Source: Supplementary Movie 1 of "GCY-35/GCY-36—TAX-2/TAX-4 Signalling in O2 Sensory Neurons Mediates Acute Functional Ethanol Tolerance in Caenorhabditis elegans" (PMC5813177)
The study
The authors place young adult worms of different genotypes on agar with or without ethanol, track their crawling speed, and test whether oxygen-sensing neurons and genes acting in them affect how worms respond to ethanol over time.

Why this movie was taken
It shows the wild-type strain N2 on ethanol; a companion movie shows N2 without ethanol, and others show mutant strains. The opening label reads "N2, Treated with 500 mM ethanol". Worms were kept off food for 30 min, then moved to a bacteria-free NGM agar plate containing 500 mM ethanol, inside a filter paper ring (inner diameter 1.5 cm) soaked in copper sulphate to confine them. Single panel, greyscale stereomicroscope view, no fluorescent marker. Recordings were 2 min long at 1 frame per second, starting 10 or 30 min after exposure; which of the two this is, is not stated. Playback is sped up 10 times. No clock or scale bar.

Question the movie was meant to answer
How do wild-type worms move on agar containing 500 mM ethanol?

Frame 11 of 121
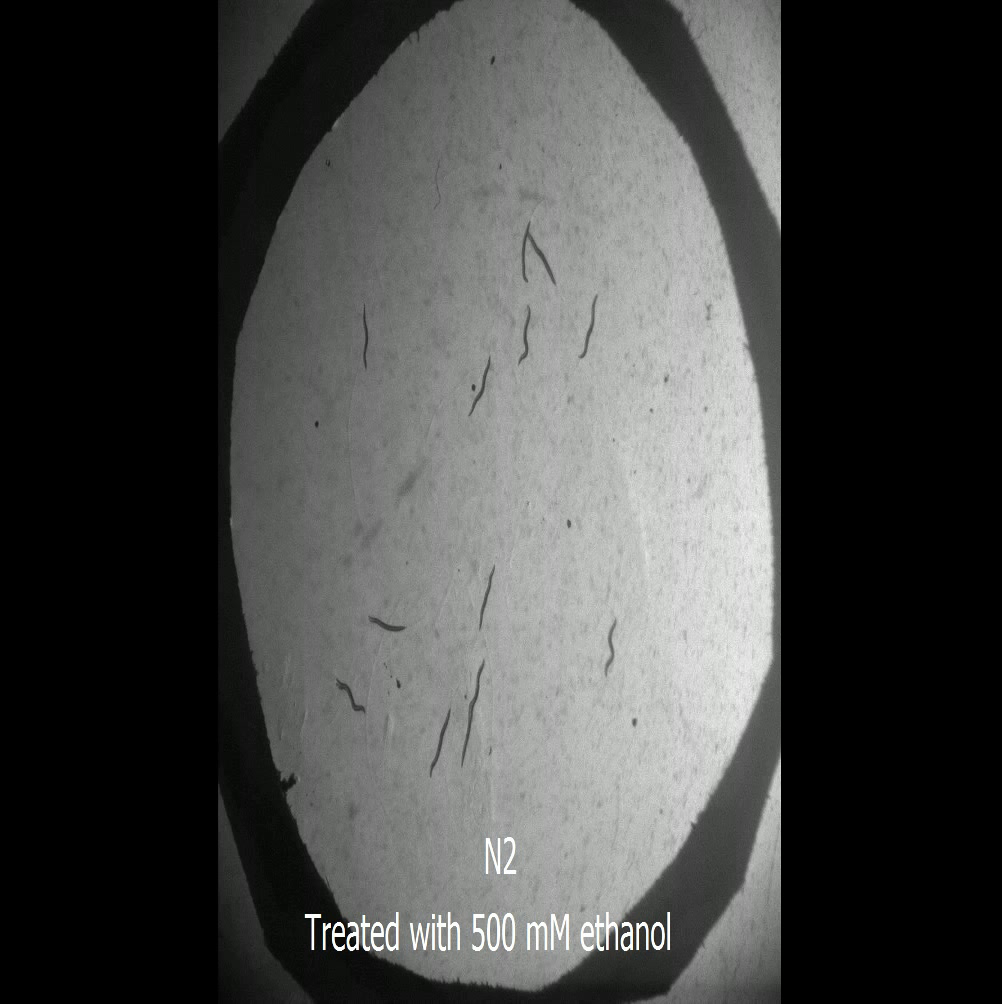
About a dozen young adult *C. elegans* lie on bacteria-free agar containing ethanol, enclosed by a copper-soaked ring whose repellent ions should keep them inside. A worm normally crawls by passing dorsoventral bends along its body: cholinergic motor neurons contract muscle on one side while GABAergic neurons relax the opposite side, and the agar's grip turns the wave into thrust. Ethanol enters from the agar and can disturb this circuit at several points. In other work it opens the BK potassium channel SLO-1, which dampens neuronal excitability and transmitter release, slowing crawling and flattening bends. Worms can partly recover during continued exposure (acute tolerance), and N2's high-activity form of the neuropeptide receptor NPR-1 slows that recovery. The study asks whether oxygen-sensing neurons also shape it.

Here the worms are already 10 or 30 minutes into exposure. Most hold long, shallow postures, though a few keep clear S-bends, so the motor system can still set alternating dorsal and ventral contraction. The flattening fits ethanol depression, but the image is stretched lengthwise (the round ring looks oval), which exaggerates straightness. Worms lie well inside the ring rather than along it, perhaps because they have travelled little. One frame cannot tell crawling from paralysis.

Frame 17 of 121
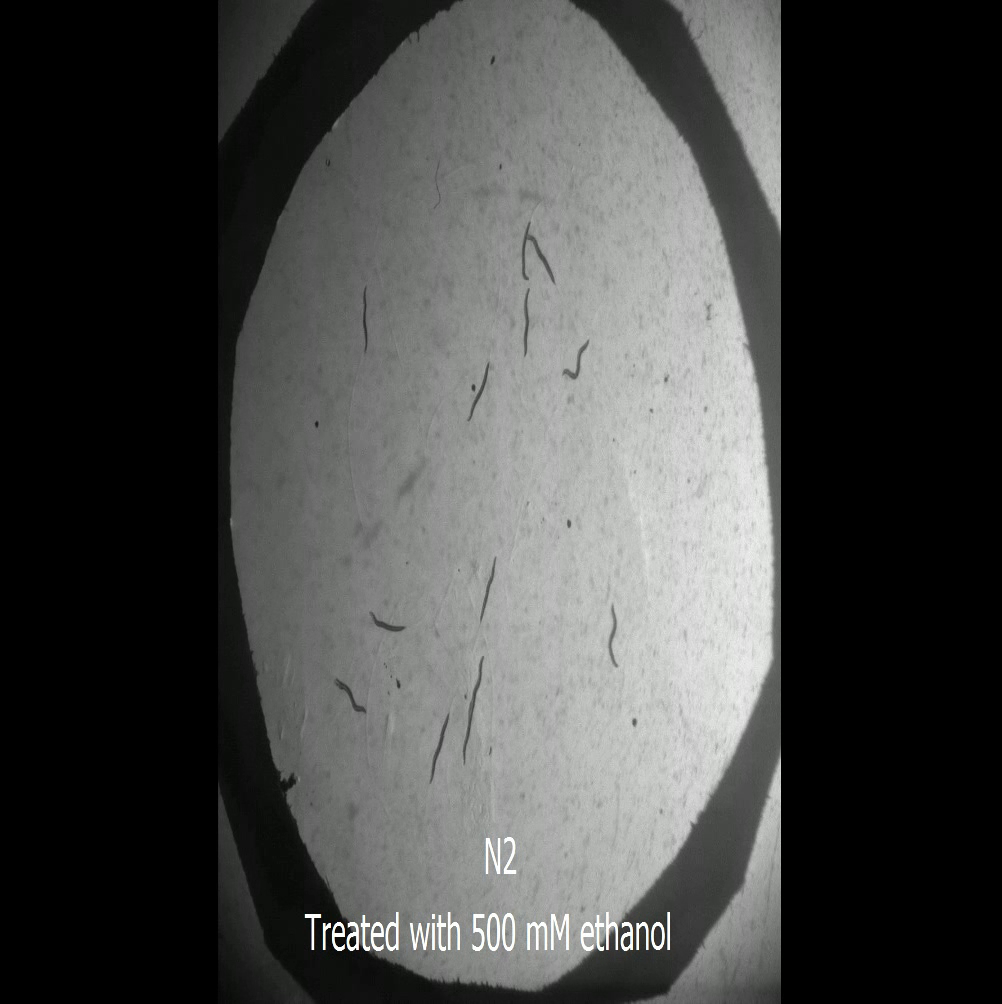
The motor circuits are slowed but not paralysed: several worms still turn muscle contraction into thrust. Over these six seconds, three worms (one on the left, one near the top centre and one at the lower right) each advance about a quarter of a body length along their own axis. Assuming adults about 1 mm long, that is roughly 40 µm/s, well below the 150–250 µm/s often reported for untreated worms off food. Others barely shift, so depression varies between animals.

The worm to the right of the top-centre group behaves differently. Its lower end hooks sideways and swings back, then the body follows in a burst, with the rear covering about half a body length in the last three seconds (roughly 190 µm/s). Deep bending and near-normal speed therefore remain available, which suggests that ethanol mainly weakens how steadily the circuit is driven, rather than muscle strength. Uneven acute tolerance could also explain it. Without identifying the head, I cannot tell forward crawling from reversal.

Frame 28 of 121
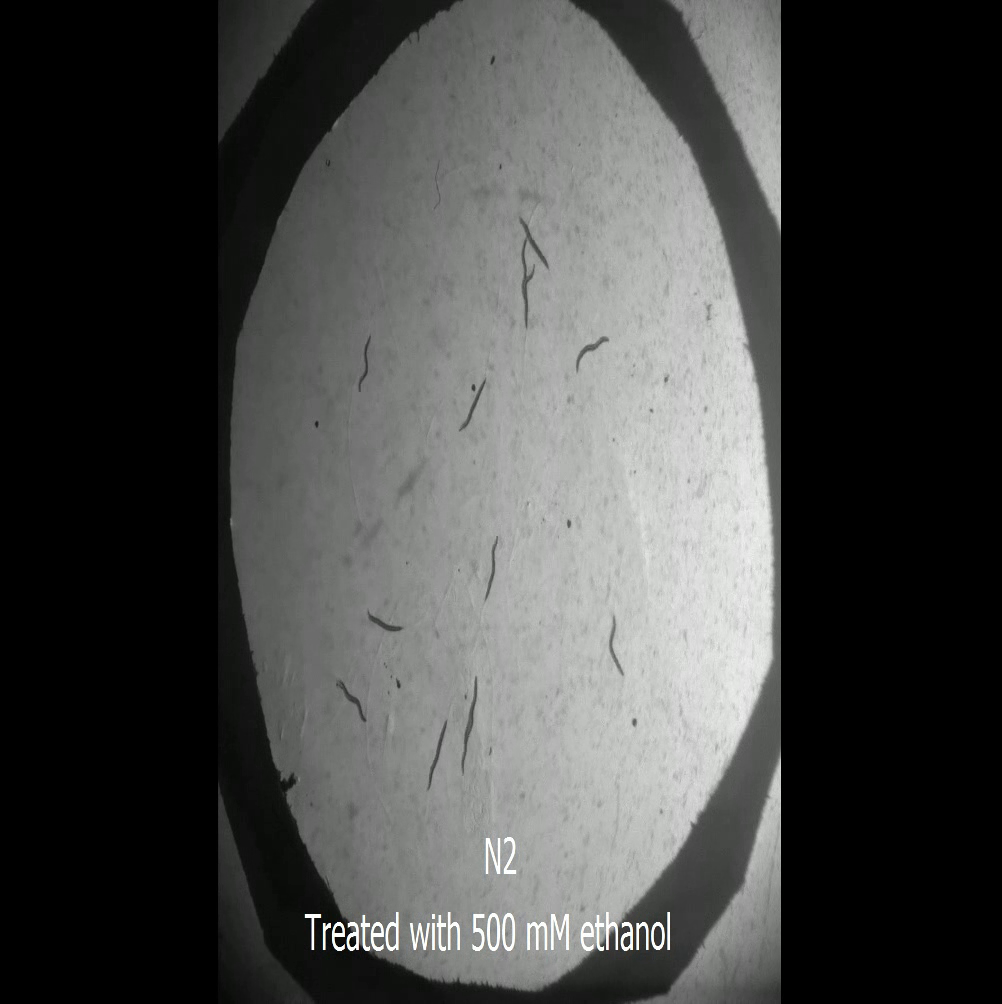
Crawling here is intermittent rather than uniformly slow, which supports weakened sustained drive over muscle failure. The left worm drifts slightly one way in a nearly straight posture for about four seconds, then forms alternating bends and crawls the other way, covering most of a body length in the last five seconds. Scaled against the ring, that is about 150 µm/s, the low end of the untreated range. Bends and speed return together, as expected when the motor neurons again pass a wave along the body.

The worm right of the top-centre group likewise backs out of its hook, then slows. Direction switching therefore survives, probably through the command interneurons that select forward or backward motor neurons. Untreated worms also pause and reverse, so this alone is not an ethanol signature.

Others creep a third of a body length or less over eleven seconds. In the top-centre group, worms slide together and overlap, so individual bends there are uncertain.

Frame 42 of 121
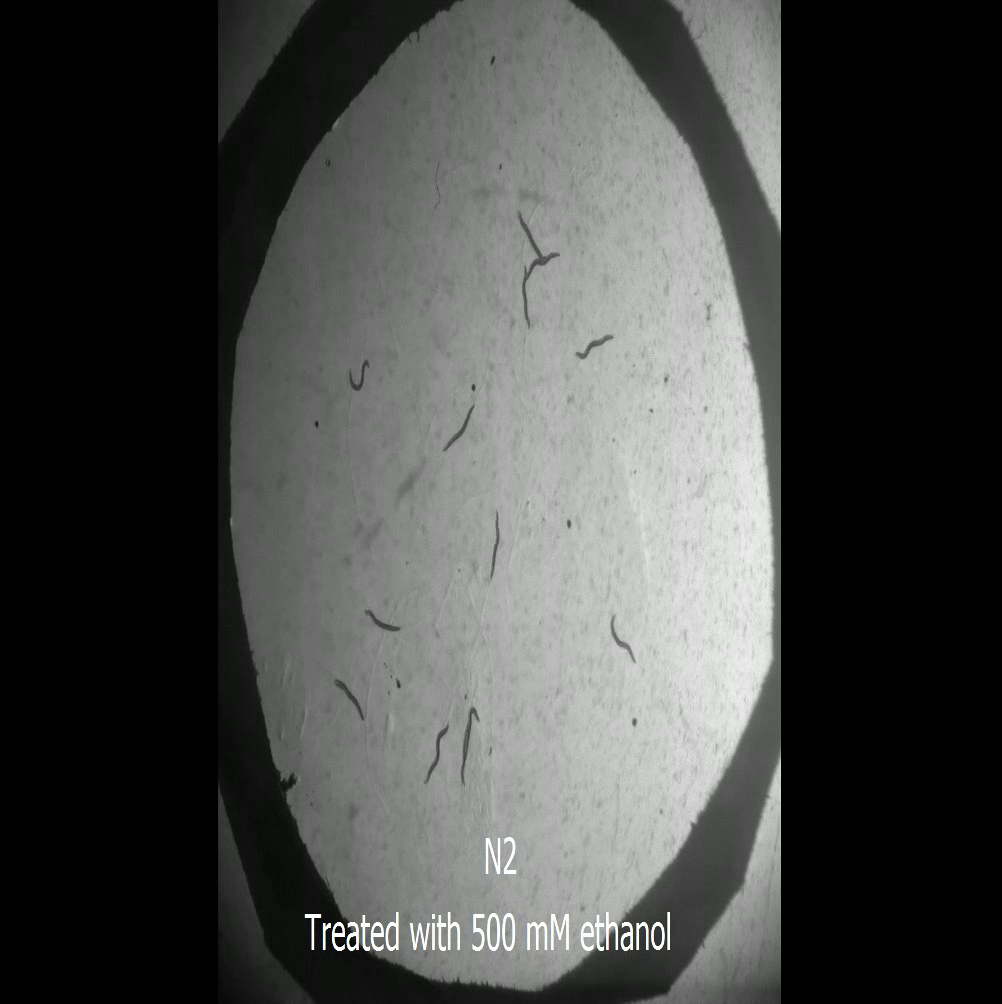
Two worms now change heading, so ethanol has left the circuits for reversal and turning working. The lower-right worm backs up about a quarter of a body length in two seconds, curls its lower end sideways, then leads off with that end on a new course. The left worm makes a short advance, pauses, then reverses about 0.4 body length in three seconds (roughly 135 µm/s) and folds deeply. Both resemble the reversal-and-turn search behaviour of untreated worms off food. There the head makes the sharp bend, so the lower-right worm's hooked end is probably its head. In the left worm the deep fold lies toward the lower end, which led the retreat and is probably the tail, while its upper tip also bends.

Sustained propulsion remains weak. The central worm advances about a third of a body length in seven seconds, then nearly stalls as its body straightens, again linking lost bends to lost thrust. Of two worms near the lower-left rim, one keeps almost the same curve and the other flattens its S-bend; neither gains ground. Changing posture alone is not crawling: thrust needs bends that travel along the body.

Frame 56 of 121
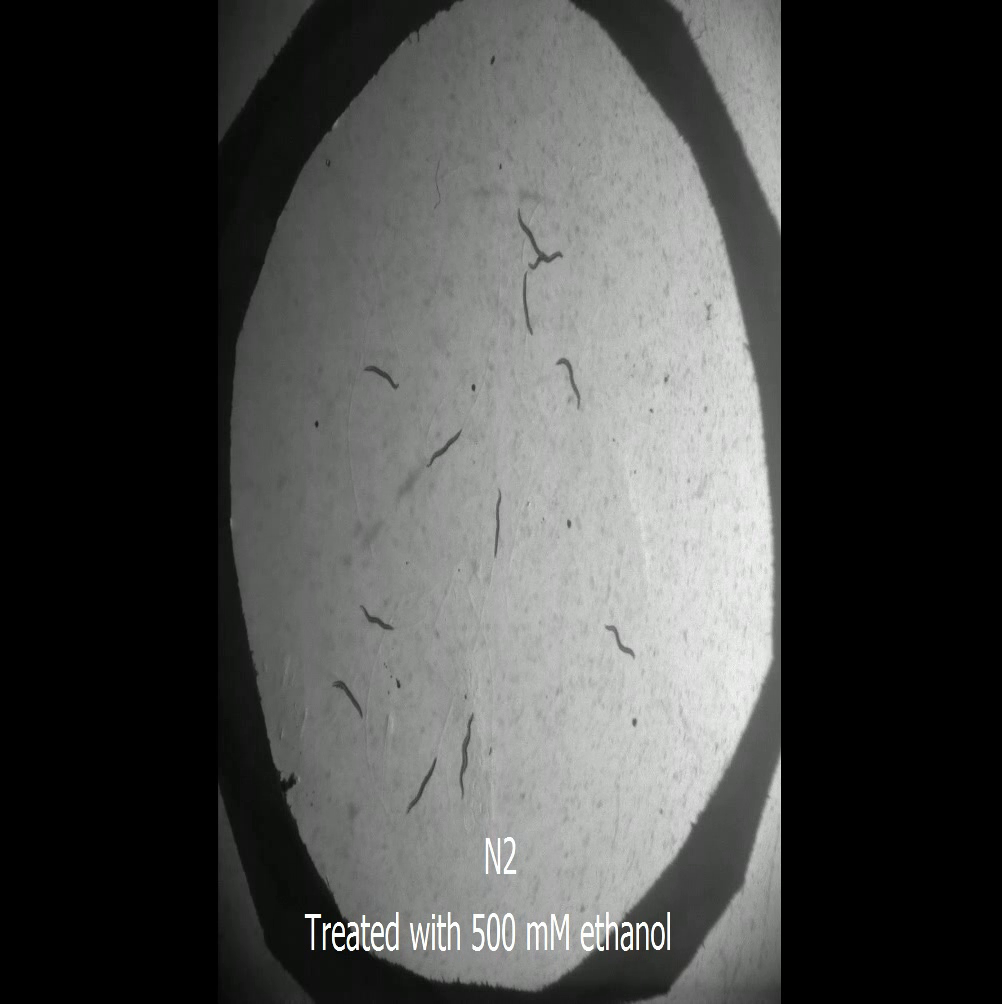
The worms still carry out reorientation, but they gain little distance afterwards, which suggests that sustaining a run is harder than starting a turn. The worm right of the top-centre group withdraws about 0.9 body length in seven seconds, briefly near 150 µm/s, then bends its opposite end sharply and leads off roughly perpendicular, covering only about 0.4 body length in the next seven. This reversal-then-turn order marks that end as the probable head. The left worm turns onto a new heading, led by its upper end, then slows almost to a halt.

In the bottom pair, the upper of two overlapping worms hooks its upper end sideways, pushes out about two-thirds of a body length, then in about four seconds pulls back beside its neighbour, abandoning the new course.

The lower-right worm straightens and stalls, then regains an S-bend as it withdraws. Its motor neurons therefore lost patterned drive only temporarily. Bend depth alone does not set speed, however: the straight central worm creeps about a third of a body length over 14 seconds, probably on a very shallow wave, while one lower-left worm forms clear bends but barely moves. This qualifies the earlier link between straightening and lost thrust.

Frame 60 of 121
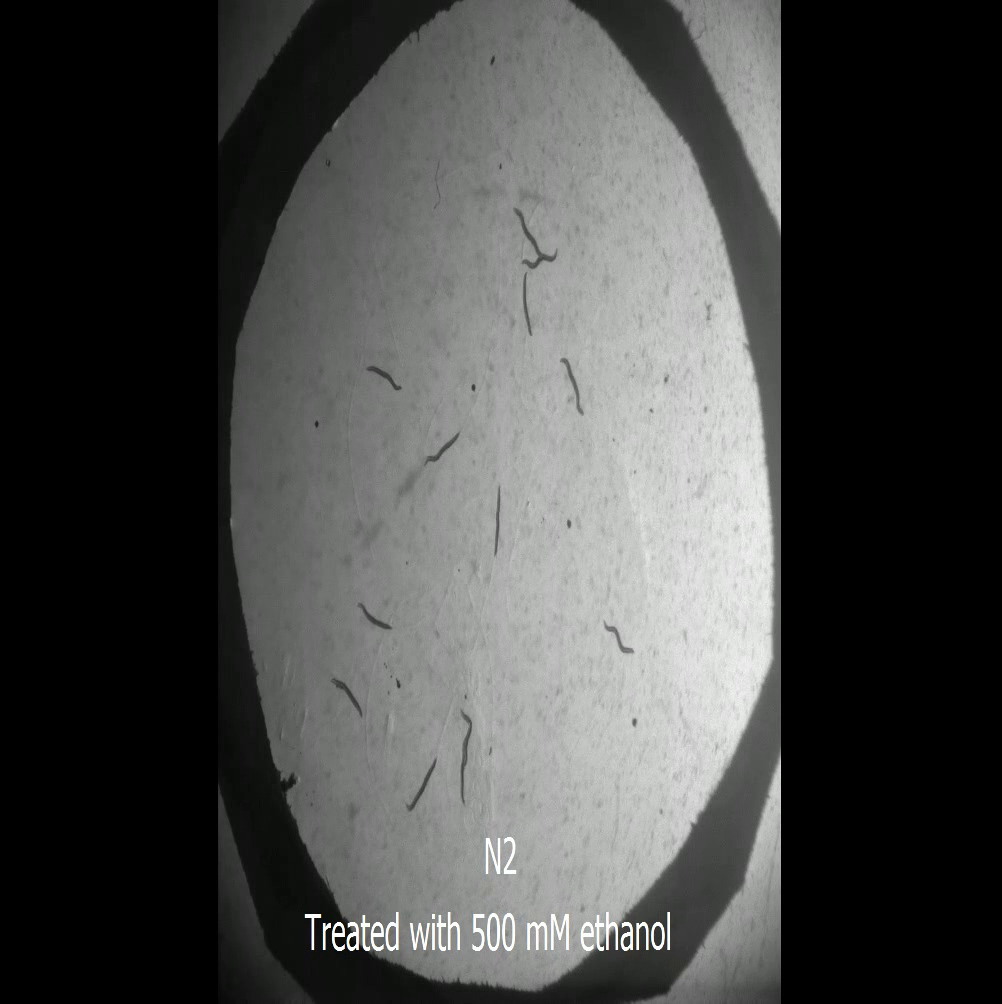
Over about three seconds (the last image repeats the one before), most worms advance only about a tenth of a body length or less (roughly 25 µm/s), although their ends still bend. The left and left-centre worms swing one tip sideways and back, while the rest of the body barely moves. Those tips lead the slow advance, so they are probably heads. In untreated worms, head bends are passed backward partly because B-type motor neurons sense the bend just ahead; ethanol may weaken that handover or the circuit's overall drive.

Bends do still travel in places. The worm right of the top-centre group slides out of its hook, and the lower-right worm deepens its S-bend yet gains little ground. In the bottom pair, the upper of the two overlapping worms swings its upper end from one side to the other, perhaps starting another reorientation, while the lower worm creeps only slightly. The straight central worm keeps creeping barely measurably, so I cannot call it paralysed.

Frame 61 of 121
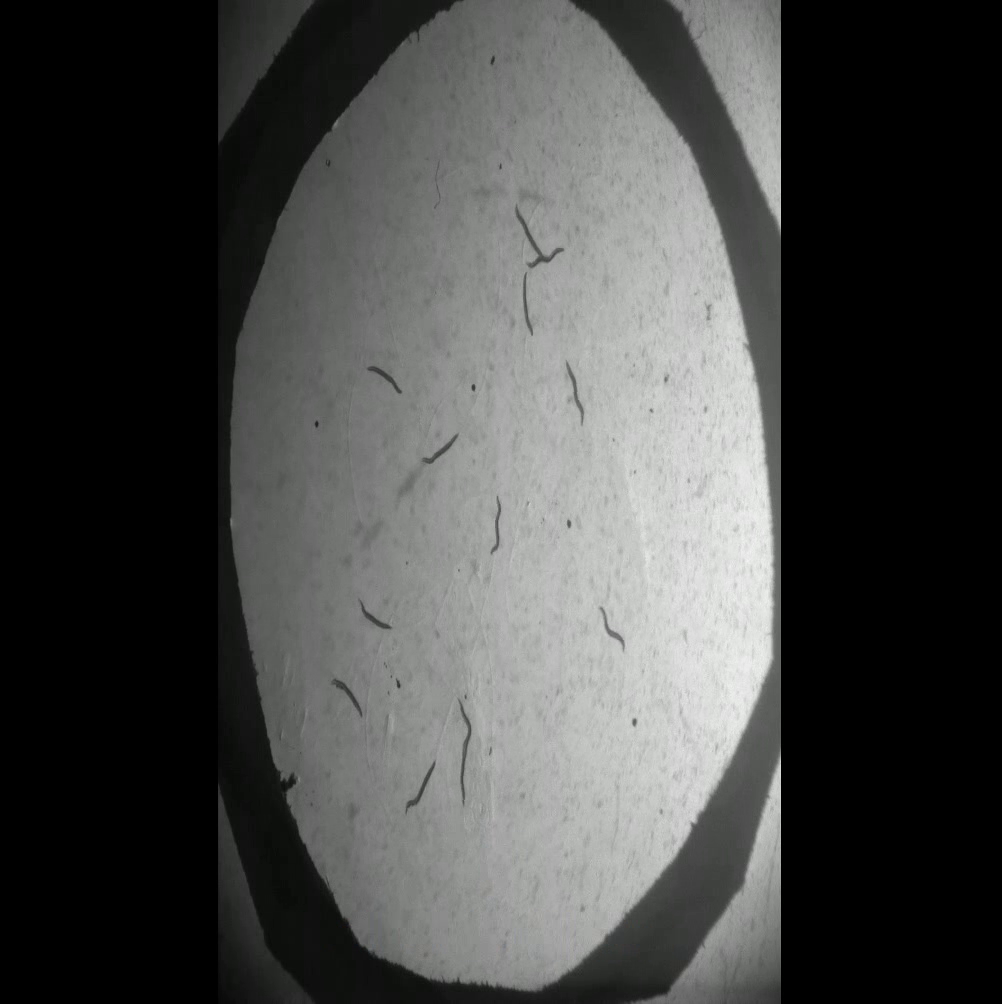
The lower-right worm turns its S-bend into thrust: it advances about a quarter of a body length as the S-bend loosens and its rear swings into line, as expected when a bend is passed along the body. Because the previous image was a repeat, this step spans about two seconds, giving roughly 120 µm/s, faster than most neighbours but below the usual untreated range. The central worm, straight a moment ago, now holds an S-bend, so its earlier straightness was not paralysis. Most other worms shift no faster than before, so this is one or two animals changing state, not a burst shared by the group.

Local bending still fails to spread in others. In the left worm of the bottom group, the lower tip flips its curl while the far end stays put, and one lower-left worm keeps its posture. In the overlapping bottom pair, the upper worm opens its hook and extends upward while the lower one stays nearly still.

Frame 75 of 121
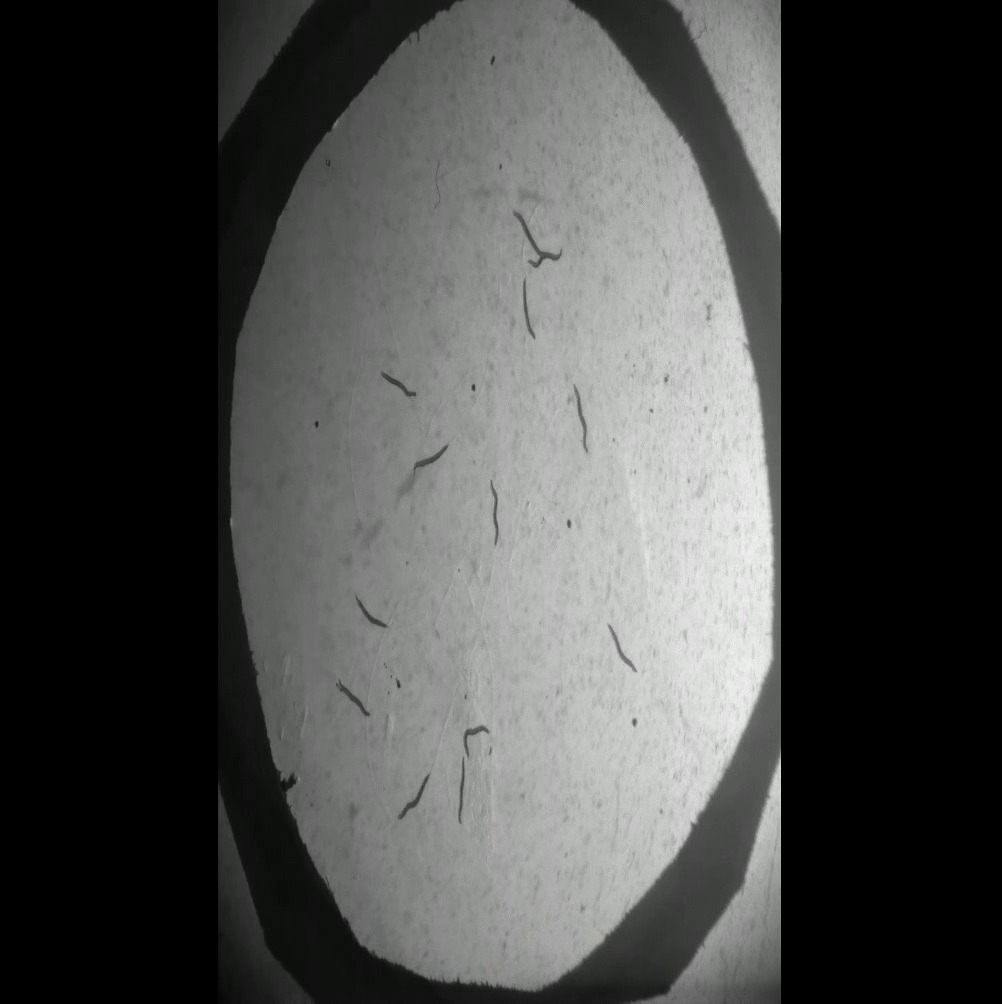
The upper animal of the bottom pair completes a clear reorientation: it edges upward for about five seconds, backs up alongside the lower worm for about four, then throws its upper end into a deep sideways hook and leads off with it. This order, reversal then sharp bend, marks that end as the probable head, so one-sided neck contraction survives. This time, unlike its abandoned excursion before, the rest of the body starts to follow and the two worms come apart.

Sustained runs stay slow. The central worm slips about a third of a body length one way in two seconds with a deepened S-bend (roughly 150 µm/s), then creeps about half a length the other way over twelve, its bends flattening (about 40 µm/s). One animal therefore has both gears, which favours weak or unsteady circuit drive over failing muscle, though off-food worms also switch direction. One lower-left worm hooks its lower end for several seconds, then straightens with little progress: local bending again fails to become thrust.

